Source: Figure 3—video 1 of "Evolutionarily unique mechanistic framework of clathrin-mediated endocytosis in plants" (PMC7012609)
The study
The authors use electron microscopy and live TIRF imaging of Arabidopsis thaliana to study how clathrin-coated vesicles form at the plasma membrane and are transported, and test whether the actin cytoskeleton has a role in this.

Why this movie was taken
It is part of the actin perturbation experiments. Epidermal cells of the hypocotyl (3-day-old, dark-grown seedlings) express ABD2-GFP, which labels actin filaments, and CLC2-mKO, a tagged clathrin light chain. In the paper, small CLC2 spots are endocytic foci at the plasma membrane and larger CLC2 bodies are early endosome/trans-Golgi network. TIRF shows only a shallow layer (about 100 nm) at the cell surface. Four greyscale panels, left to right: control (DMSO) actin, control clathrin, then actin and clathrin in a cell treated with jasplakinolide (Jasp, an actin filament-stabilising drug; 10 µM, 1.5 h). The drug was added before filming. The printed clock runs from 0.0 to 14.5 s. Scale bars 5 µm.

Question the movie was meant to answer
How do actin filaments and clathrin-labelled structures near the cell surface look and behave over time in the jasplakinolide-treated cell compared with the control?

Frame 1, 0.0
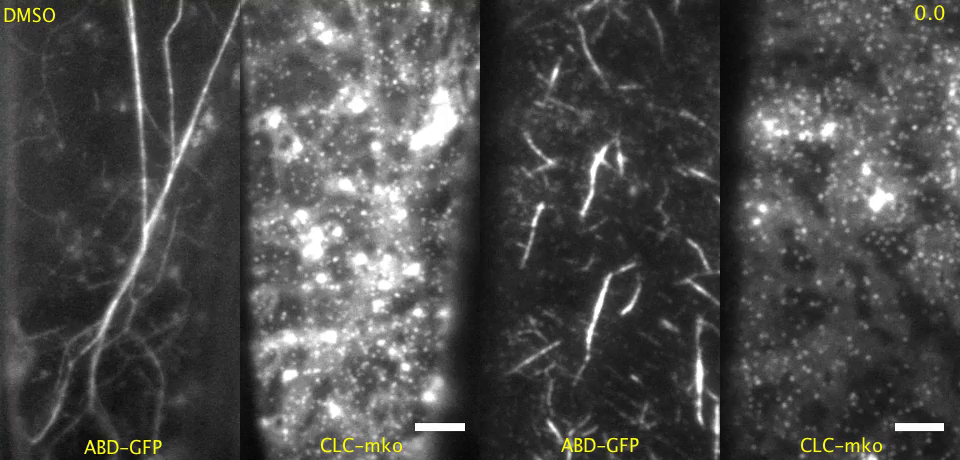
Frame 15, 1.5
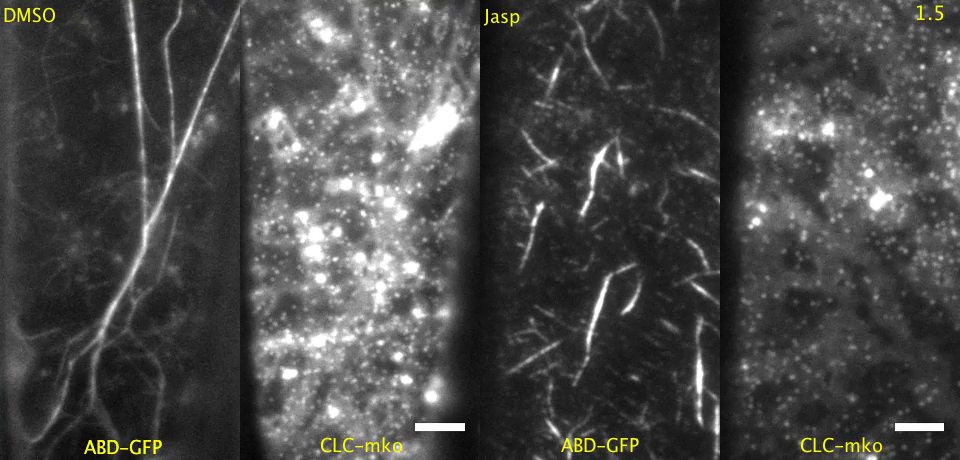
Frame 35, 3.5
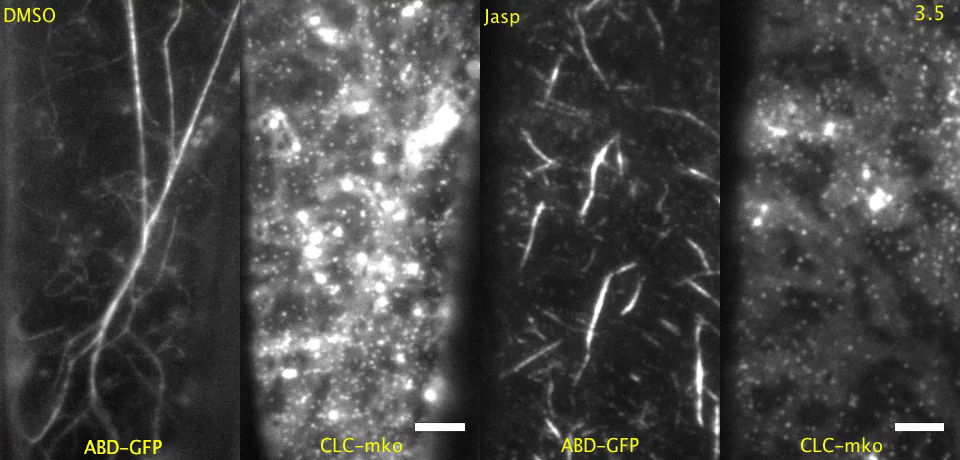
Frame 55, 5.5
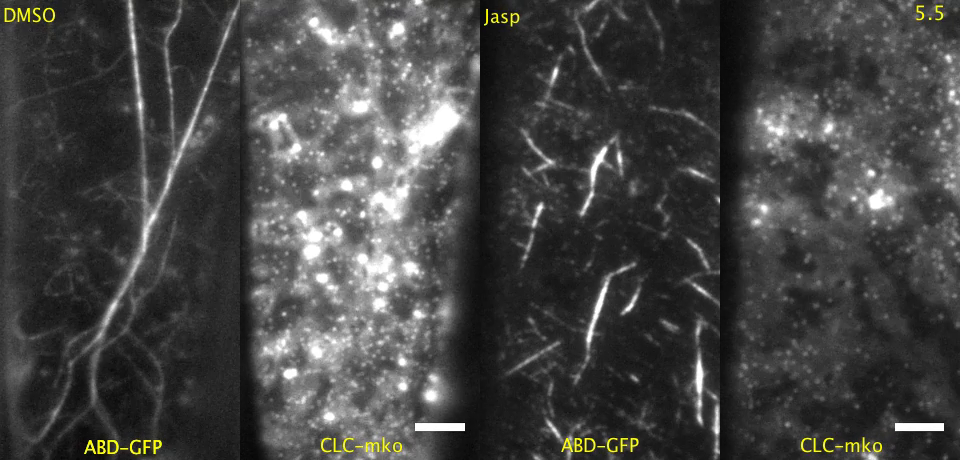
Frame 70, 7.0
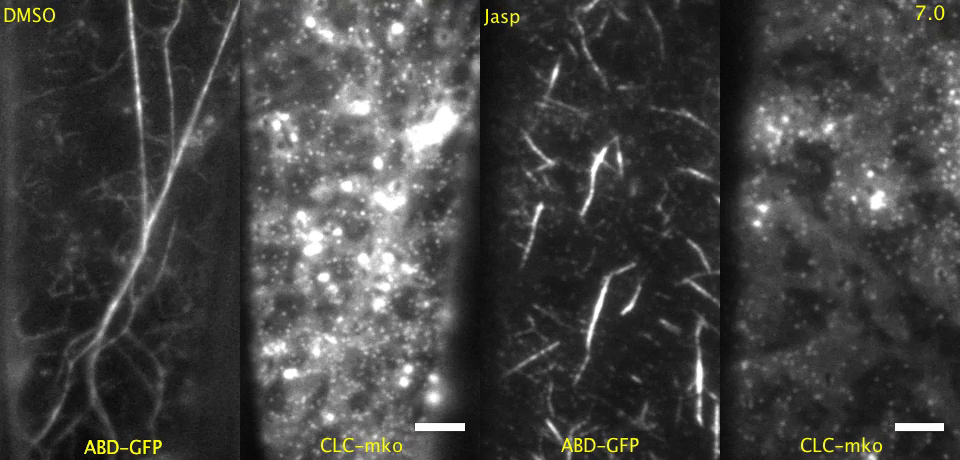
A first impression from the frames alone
A body creeps along one cable about ten times slower than cargo on the neighbouring cable. The lone body moves about 4 µm toward the junction over the whole movie, roughly 0.3 µm/s with pauses, while the large lobe on the diagonal cable covers a similar distance in about 1.5 s. Both move toward the same junction. In frames 137-146 the creeping body comes into contact with a smaller spot and then looks elongated. Two such different speeds within a few µm argue against one uniform stream carrying everything. Different motors, motor number, tethering or drag are possible explanations (inference).

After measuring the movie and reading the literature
A slow endosome that mostly pauses between runs
One clathrin-labelled endosome beside an actin cable in a plant cell looks about twelve times slower than one piece of cargo on the next cable mainly because it spends most of the time stopped; during its runs the gap is about fourfold, and one body cannot show that the cable sets the speed.

The claim that needs most testing failed for lack of cases. Whether one actin cable carries cargo more slowly than its neighbour requires several travellers on each. On the straighter cable only 1 of 6 tracks travelled, and the two fast pieces on the diagonal are known only from line profiles.

The movement itself is real. With repeats collapsed there are 30 images 0.5 s apart. The body travels 3.8 um in 14.5 s, 0.26 um/s, while the clathrin panel shifts by at most 0.2 px. Without the final stretch, where a touching spot may pull the centroid, it still moves 3.0 um in 13 s in one direction (p=0.003).

"Creeping" is mostly an average over stops. Before contact, 7 of 26 steps, averaging 0.76 um/s, carry 90% of the distance. The fast lobe moves at about 3.1 um/s over two intervals. The ratio is about 12 for the body's mean and about 4 for its runs. An earlier piece on the diagonal cable goes from about 3 to 0.6 um/s, so that cable carried slow motion too, although only as the piece neared the crowded junction.

Pausing is common in one other control cell: in Figure 4-video 2, 34 of 46 travelling clathrin bodies paused at least a quarter of the time, with median run speed 0.87 um/s; after latrunculin 0 of 42 travelled. Figure 3-video 2 gave just 2 travellers in 142 control tracks, both pausing, and 0 of 62 after latrunculin. One body in Figure 5-video 1, judged by eye, waits about 11 s before moving.

Some results go against a wholly ordinary reading. Thirty-eight of the 46 travellers reached 1.1 um/s; this body did not. Both pieces on the diagonal reached 2.6 um/s or more. A cable effect is therefore unlikely on present evidence, not excluded.

The body lies 0.6-0.7 um to one side of the cable's bright line, so riding on it is inferred. It touches a smaller spot near the end; fusion cannot be decided in the saturated display.

The paper shows slow and fast Golgi tracks intermixed but not this pattern in the passages read. Stop-and-go Golgi movement is established, run/pause analysis is standard, slow Golgi and fast puncta are on record, and so is TGN heterogeneity.

My reading: one example of ordinary stop-and-go transport. Motors, tethers, drag and organelle identity are untested.

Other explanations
1) Cable-specific run speeds (motors, bundling): about 9%. For: 2 of 2 pieces on the diagonal reach >=2.6 um/s against 0 of 1 on the straighter cable. Against: one cargo only; 1 of the 2 pieces also moved at 0.6-1.2 um/s on the diagonal, although near the junction.
2) Sample or cable drift: <1%, excluded by registration with a positive control.
3) Body attached beside the cable (side filaments, ER, microtubule) rather than riding it: about 25%, compatible with the best explanation. For: 0.6-0.7 um offset. Against: nearly constant offset; body size and depth also give one. No ER or microtubule marker, so untestable here.
4) Fast lobe is bulk cytoplasm or an aggregate rather than motor-bound cargo: about 35%, untested, compatible with the best explanation. For: large, saturated, detaches and joins another mass. It would make the comparison unlike with unlike.
5) Lobe mis-linked between images 1.5 um apart: about 10%. The three positions are evenly spaced, but only two intervals support 3.1 um/s.
6) Body mis-tracked: <2%; the cross follows the same spot in all 30 images.

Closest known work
PMC3402901 (opened), nearest: review stating Golgi stacks move 'stop-and-go' on actin with myosins (citing Nebenfuhr 1999) and that organelles pause at cortical microtubules (citing Hamada 2012). Same behaviour; Golgi instead of clathrin-marked bodies.
PMC13680970 (opened): N. benthamiana organelle motion split into linear runs and wiggling pauses; motor recruitment or microtubule anchoring changes them. Same decomposition; mitochondria, peroxisomes, ER.
PMC8514473 (opened): Golgi mean 0.72 um/s against MRF7 puncta 1-9 um/s (mean 4) in tobacco leaf. Same size of contrast; different cargo types.
PMC6294250 (opened): TGN subpopulation with TGNap1-dependent motility. Closest for TGN heterogeneity; not by cable.
PMC3432474 (opened): myosin XI-dependent vesicle transport; slow zigzag in the triple mutant.
PMC59480 (Nebenfuhr 1999): tried, not in the open collection. Akkerman 2011 known only as cited in PMC13680970.
Left as new: nothing beyond one example in a clathrin-marked body.

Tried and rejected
Drift and misregistration as the cause (rejected). First counts in the other movies included repeated frames; redone with repeats removed (200 real images of 300, 80 of 120), Fig 4-video 2 stays at 34 of 46. The last 1.5 s of the body's track can be biased by the touching spot; conclusions hold without it. Population tracking in the main movie ranks the body third in net speed of 87 tracks, median 0.06 um/s: it is slow only against the lobe. Single-step maxima there include linking errors, so no two-class test was made. Cable-by-cable counting gave too few movers. Automatic tracking in Fig 5-video 1 failed after about 13 s. Searches returned no paper comparing neighbouring actin cables.

